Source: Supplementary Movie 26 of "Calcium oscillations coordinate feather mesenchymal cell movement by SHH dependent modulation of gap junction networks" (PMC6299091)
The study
The authors culture pieces of dorsal skin from chicken embryos, film calcium and cell movement in the growing feather buds, and test calcium channels, gap junctions and signalling pathways with drugs and genetic tools.

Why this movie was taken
It belongs to a set of long calcium recordings of buds on stage 34 (Hamburger & Hamilton) skin treated with channel or gap junction blockers. This one is probably a gap junction blocker, either carbenoxolone (150 µM) or PMA; the exact drug is not confirmed. Cells are infected with a virus carrying GCaMP6s (green, brighter when calcium rises) and mCherry (red, a reference for uneven infection). Left panel: green and red merged. Right panel: pseudocolour map, apparently the GCaMP6s/mCherry ratio, on a dark blue background. It appears to be an optical section of a 3D stack; skin explants were scanned about every 6 min. The printed clock runs from 00:00:00 to 09:12:01, read as hours:minutes:seconds. Scale bar 50 µm.

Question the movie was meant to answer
What does the calcium signal in the bud do over several hours under this treatment, where and when?

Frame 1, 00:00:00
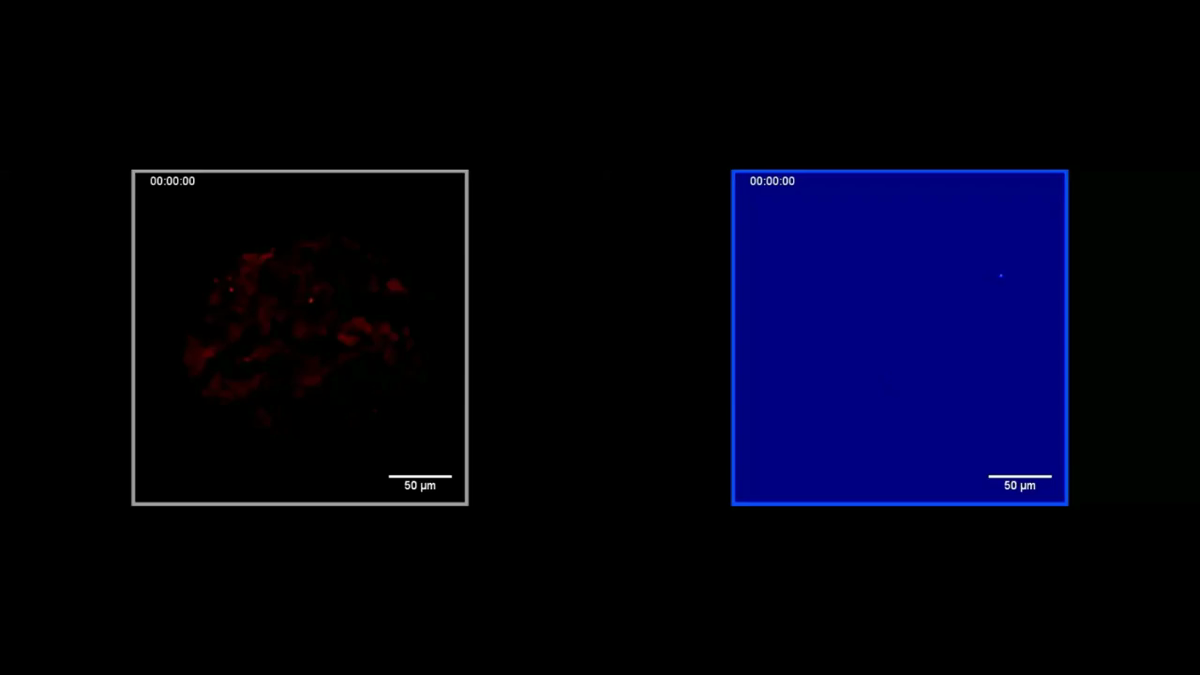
The feather bud is a dome of dermal mesenchyme capped by epithelium, and at this stage it is starting to elongate along the body axis. The section appears to cut across the dome parallel to the skin, so its margins are the bud's sides and neither tip nor base is in view. In such buds, mesenchymal cells admit calcium through voltage-gated and store-operated channels. Connexin-43 is the most abundant connexin in growing feathers; it helps calcium signals pass between cells and supports elongation (PMC11161087). Shh signalling is thought to tune this network. If a gap junction blocker was used here, as seems likely, the experiment asks whether cells cut off from their neighbours still raise calcium, and whether activity becomes scattered, synchronous or silent.

At the start, the labelled cells are calcium-quiet. mCherry marks patchy, cell-sized and elongated profiles across about 175 µm, so infection is mosaic; the outermost profiles are probably epithelial. GCaMP6s is barely detectable. The one raised speck in the ratio map, about 4 µm across, lies in dark tissue just outside an mCherry-positive cell. Neither reporter rises above background there, so it is probably a ratio of two near-zero signals, not a calcium rise. Low calcium could reflect the drug or simply rest between events: one optical section, sampled every 8 minutes, cannot tell them apart.

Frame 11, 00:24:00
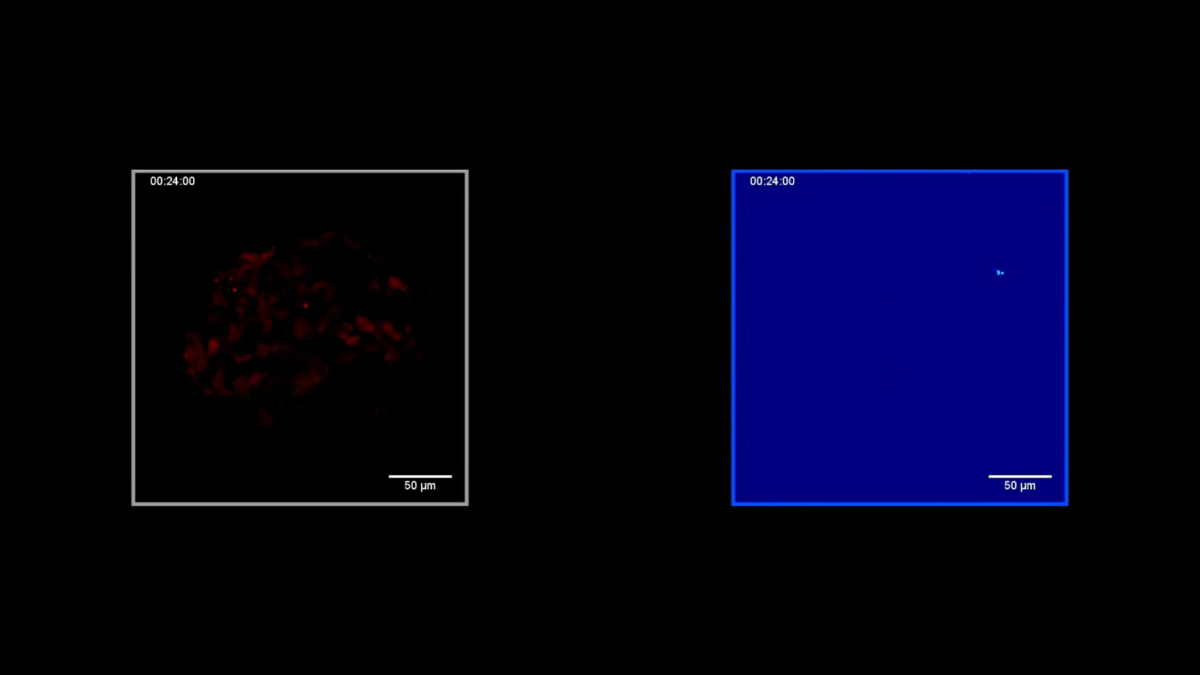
The bud stays calcium-quiet: none of the infected cells visible in this section shows a sustained, cell-wide rise, and no activity spreads between neighbours. mCherry still marks the same groups of cells, so the lack of signal is not a loss of reporter-bearing cells. A blocked network would look like this, but so would a resting one.

The marginal site grows by 00:08, weakens at 00:16 and is strong again by 00:24, reaching several micrometres across. Its return to the same place makes random noise less likely, but it follows the outer rim of an isolated mCherry-positive cell and lies in tissue where neither reporter is visible. A false ratio in the dark fringe of a bright cell explains that better than calcium inside a cell, although a very weakly labelled process cannot be excluded. A second speck, about 2 µm across, appears deeper in the bud at 00:08 only.

The tissue shifts only slightly. Some profiles look more separate, from small cell rearrangements or a focus change, while one bright punctum moves about 6 µm, perhaps a cell fragment. Elongation cannot be judged in 24 minutes from a section across the dome.

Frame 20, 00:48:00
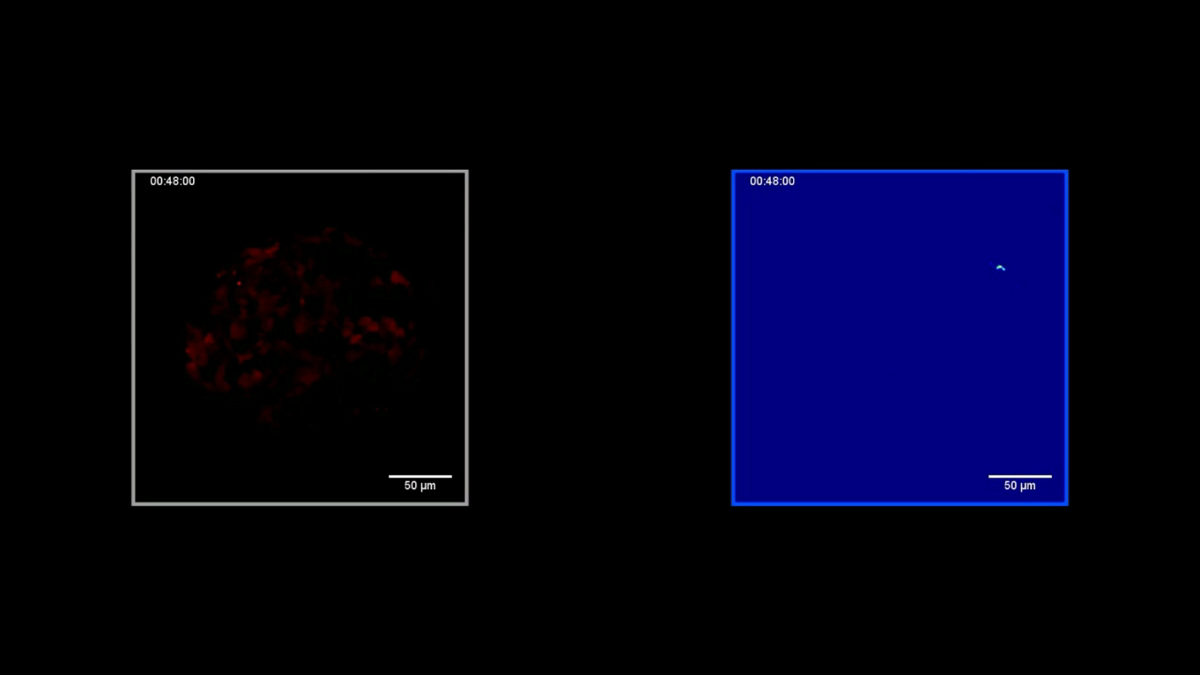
The bud's labelled cells remain calcium-quiet through 48 minutes: no infected cell shows a whole-cell GCaMP6s rise and nothing spreads to neighbours, though mCherry still marks many of them. Continued silence weakens the idea of a brief pause, but slow resting activity and a drug effect remain indistinguishable.

The marginal site persists, is largest at about 40 minutes, then becomes a thin arc. It shifts about 4 µm together with the adjacent mCherry-positive cell, always just outside that cell's outline, where neither mCherry nor GCaMP6s is visible. An arc that hugs a bright cell's rim and moves with it fits a false ratio in the cell's dark fringe better than an active process, so it says little about calcium or about gap junctions.

Much of the bud shifts 2–3 µm in the same direction, toward the upper side of the section, suggesting tissue drift more than independent migration. One central punctum fades, probably by leaving focus. Transients shorter than the 8 minutes between samples could be missed.

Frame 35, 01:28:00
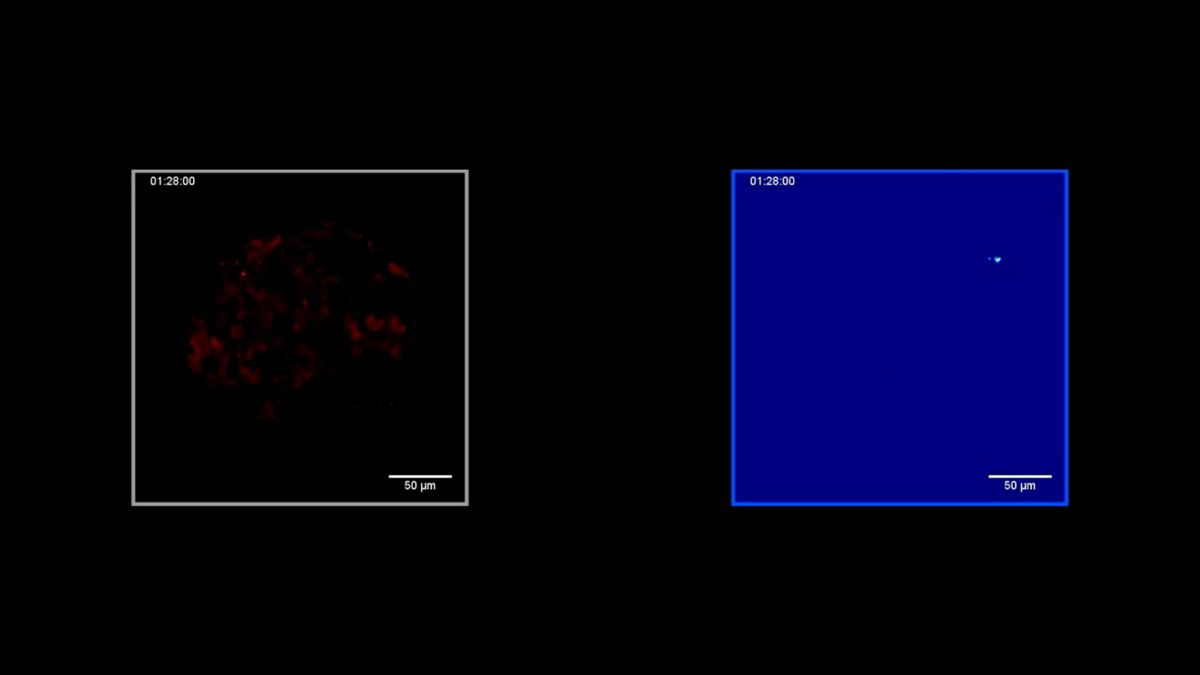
The bud's labelled cells are still calcium-quiet at 88 minutes: no mCherry-positive cell shows a whole-cell GCaMP6s rise, and no activity spreads between neighbours. The marginal site weakens at 56 minutes, has its highest ratio at 72 and then splits into two specks. A fainter speck also flickers about 18 µm away, on the other side of the same mCherry-positive cell. Both places lie outside the cell's outline in tissue with no visible reporter. Flicker on two sides of one bright cell therefore fits unstable ratios in its dark fringe better than calcium events in its processes.

That cell becomes more elongated and moves about 7 µm, and the site follows its rim. Cells on both flanks move toward the upper side of the section, while those at its upper and lower sides move only 3 to 5 µm, and one flank shifts slightly inward. Such uneven movement could be early tissue reshaping, though tilt or focus drift is equally possible. The central punctum reappears, supporting its earlier loss from focus.

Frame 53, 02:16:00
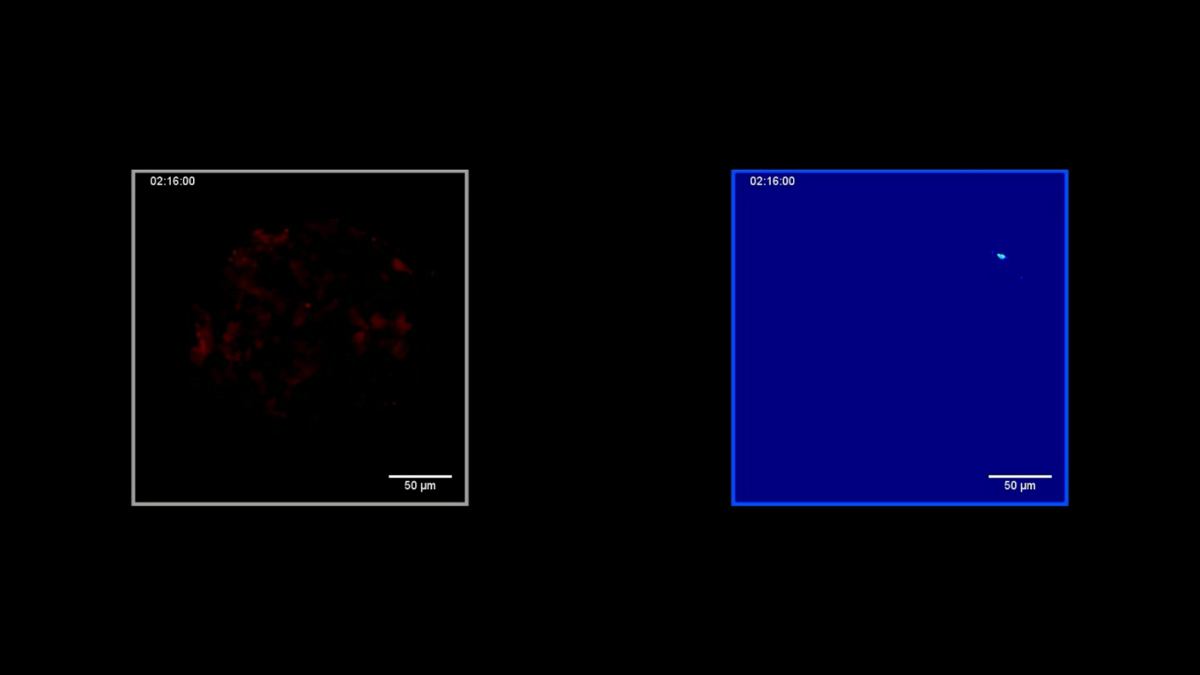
The bud's labelled cells stay calcium-quiet through 136 minutes: no infected cell shows a whole-cell GCaMP6s rise, and nothing recruits a neighbour. The marginal ratio site still fluctuates alone, high at 96 minutes, spread into a broken arc by 112, weakest at 120 and strong again by 136. It moves about 5 µm with its adjacent mCherry-positive cell and stays just outside that cell, with no visible GCaMP6s. Its swings are therefore probably ratio error, not calcium pulses.

The tissue rearranges slowly without visible calcium activity. One punctum near the upper flank travels steadily about 10 µm, inward and toward the upper side, while the central punctum moves only 3 to 4 µm, so uniform stage drift is not enough. Tilt, or cells sliding past one another, would fit. Rounded profiles inside the left flank dim and separate, and the flank punctum vanishes at the last time point, more likely by leaving the optical section than by cell death. This plane, cut across the bud, does not report elongation.

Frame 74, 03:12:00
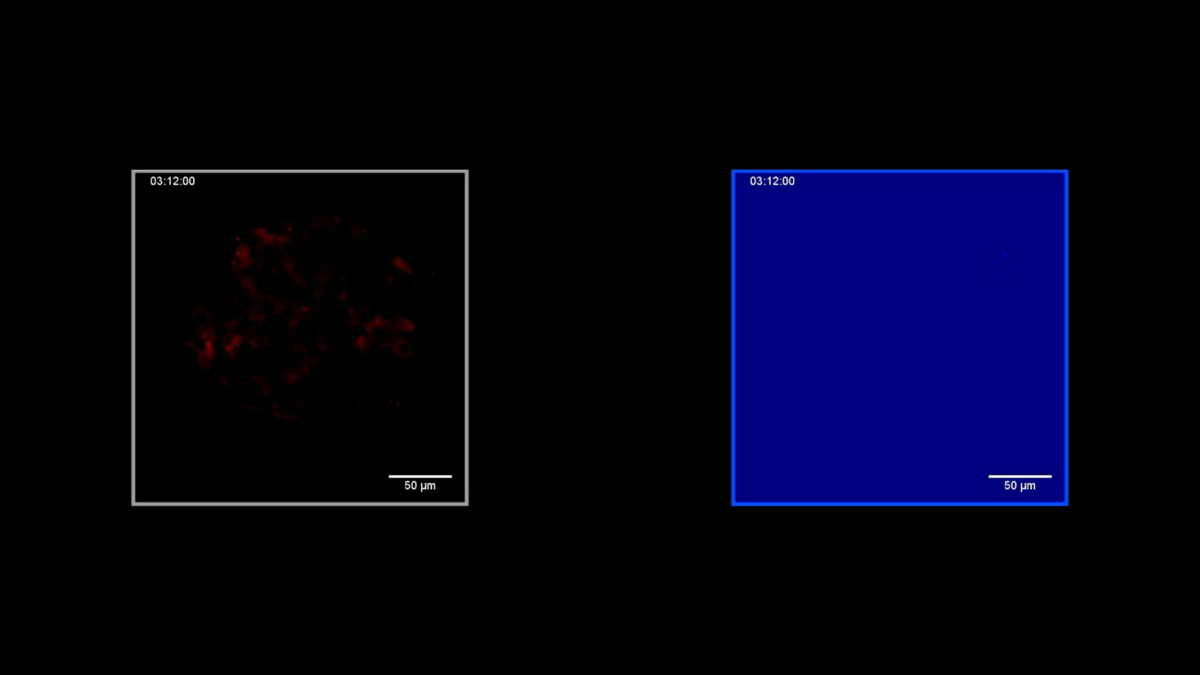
The bud's labelled cells stay calcium-quiet, and the ratio map falls almost to its floor because the marginal site fades. The site stays strong from 02:16 to 02:40, shrinks from 02:48, is weak at 03:04 and is nearly gone by 03:12. Its neighbouring mCherry-positive cell remains, so that cell has not been lost. The site sat beside that cell where neither reporter is visible, so its fading more probably reflects a change in the dark fringe of the cell than a fall in calcium, and it is not evidence of a drug effect. No infected cell shows a rise.

The tissue keeps rearranging without detectable calcium activity. The outer left-flank profile shifts inward about 6 µm while the group beside it hardly does, so the gap between them narrows; that group becomes compact, mainly between 02:48 and 03:04. The central punctum moves about 3 µm toward the lower side of the section. These uneven shifts suggest local cell rearrangement, though tilt or focus drift could contribute.

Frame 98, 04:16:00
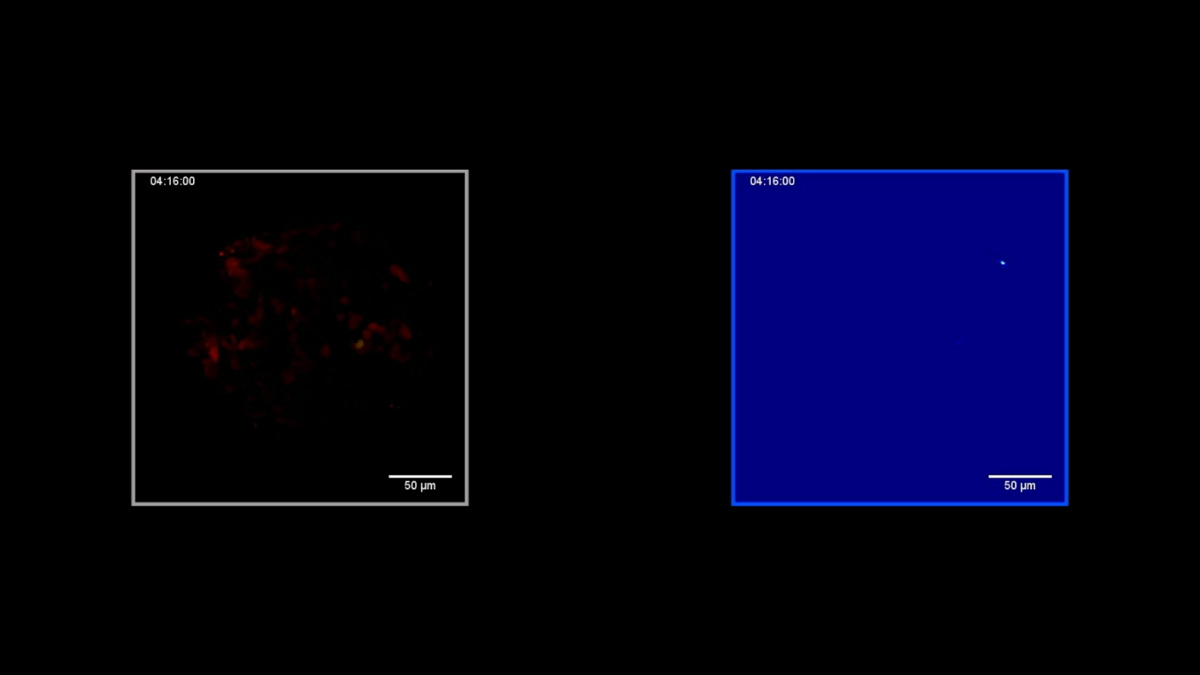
One cell now gives the movie's first convincing calcium rise. It lies at the inner end of the mCherry-positive cluster on the right flank. GCaMP6s flickers weakly there from 03:28 to 03:36, is lost at 03:44, returns at 03:52–04:00, dips at 04:08 and then climbs sharply by 04:16. Its mCherry stays nearly steady and it moves only 2–3 µm, so the flicker is not the cell crossing the focus. Small repeated pulses before a larger one would fit brief channel openings or store release building toward a threshold, though that is a guess. Its labelled neighbours do not join, as expected if gap junctions are blocked, though isolated firing alone cannot prove it.

The marginal site recovers from 03:20, peaks near 03:52 and follows the rim of its mCherry-positive cell about 8 µm toward the lower side of the section. It dominates the ratio map without visible GCaMP6s, whereas the flank cell, with clear GCaMP6s, does not register there. The map is therefore a poor guide to calcium at that margin.

Cells along the upper side also shift toward the lower side, reversing the earlier drift, while the flanks move less, and the central punctum moves about 9 µm sideways. Rearrangement or tilt would fit.

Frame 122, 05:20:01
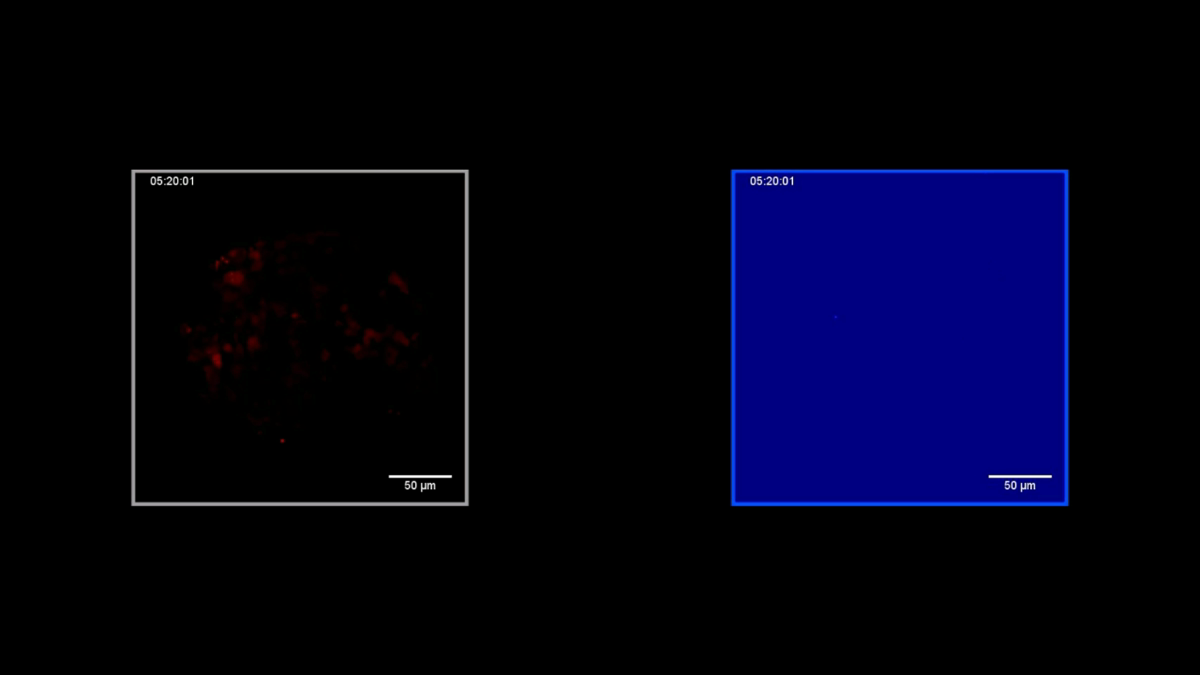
The right-flank cell completes its calcium pulse and returns to rest without recruiting a labelled neighbour. GCaMP6s peaks at 04:24, when the ratio map also lights up over a cell-sized area, falls to about a quarter by 04:32 and is at background by 04:40. mCherry persists there, so the cell was neither lost nor out of focus. After its weak flickers, the main rise and fall take about half an hour. That would fit a bout of entry or store release, then channel closure and pumping out. Recovery argues against a dying cell. Isolation again fits blocked gap junctions without proving it.

The map did not register this cell until its peak, so its floor hides weaker rises, and a quiet map cannot exclude them. The marginal site, still without visible GCaMP6s, vanishes at 04:32, returns from 04:40 to 04:56 and is gone by 05:12. A new speck about 2 µm across appears in the left half at 05:20.

Most labelled cells shift 4–9 µm toward the lower side of the section. Left-flank profiles separate abruptly after 05:04 as a punctum appears near the lower margin, more likely a focal change than migration. One left-flank profile becomes more compact from about 04:48.

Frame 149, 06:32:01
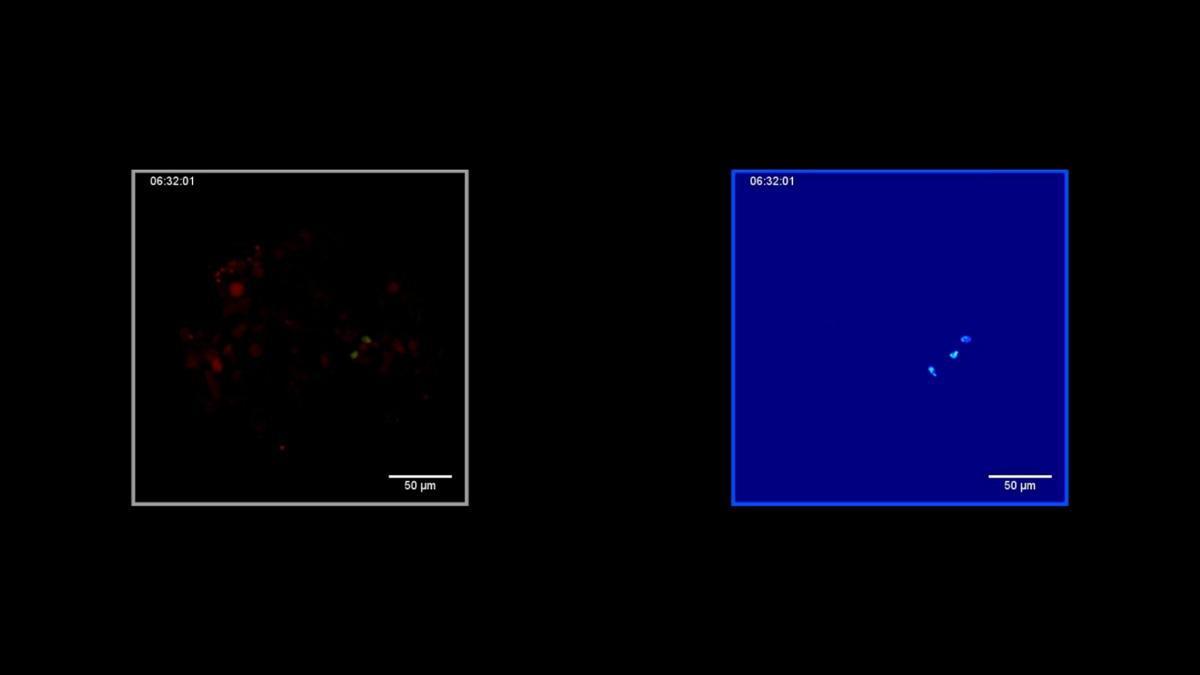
The right flank now becomes a local calcium-active group, and it includes the cell that pulsed at 04:24. Activity starts by 05:44 in a dim patch touching that cell, either a weakly labelled neighbour or another part of the same cell. The earlier pulser itself begins to rise at about 05:52, is strong by 06:00 and stays raised through 06:32, while the dim patch fades by 06:16. Another cell about 15 µm away joins at 06:00, is brightest at 06:08, then falls to a plateau. By 06:32 a further site appears in the ratio map about 21 µm inward. It is cell-sized, but both reporters are near background there, so its ratio may be inflated.

Activity thus moves outward over about 15 µm in roughly 16 minutes. Astrocyte calcium waves travel at about 9–23 µm per second (PMC5640625), so this is far too slow for such a wave. Independent firing or a slow shared cue, perhaps secreted ATP, would fit; residual coupling remains possible. Refiring by the same cell suggests that this cell is especially excitable.

Other labelled neighbours stay quiet. In the left half only a speck about 3 µm across flickers, from 05:20 to 06:16, with GCaMP6s barely above background. Labelled cells drift 5–8 µm toward the lower side of the section.

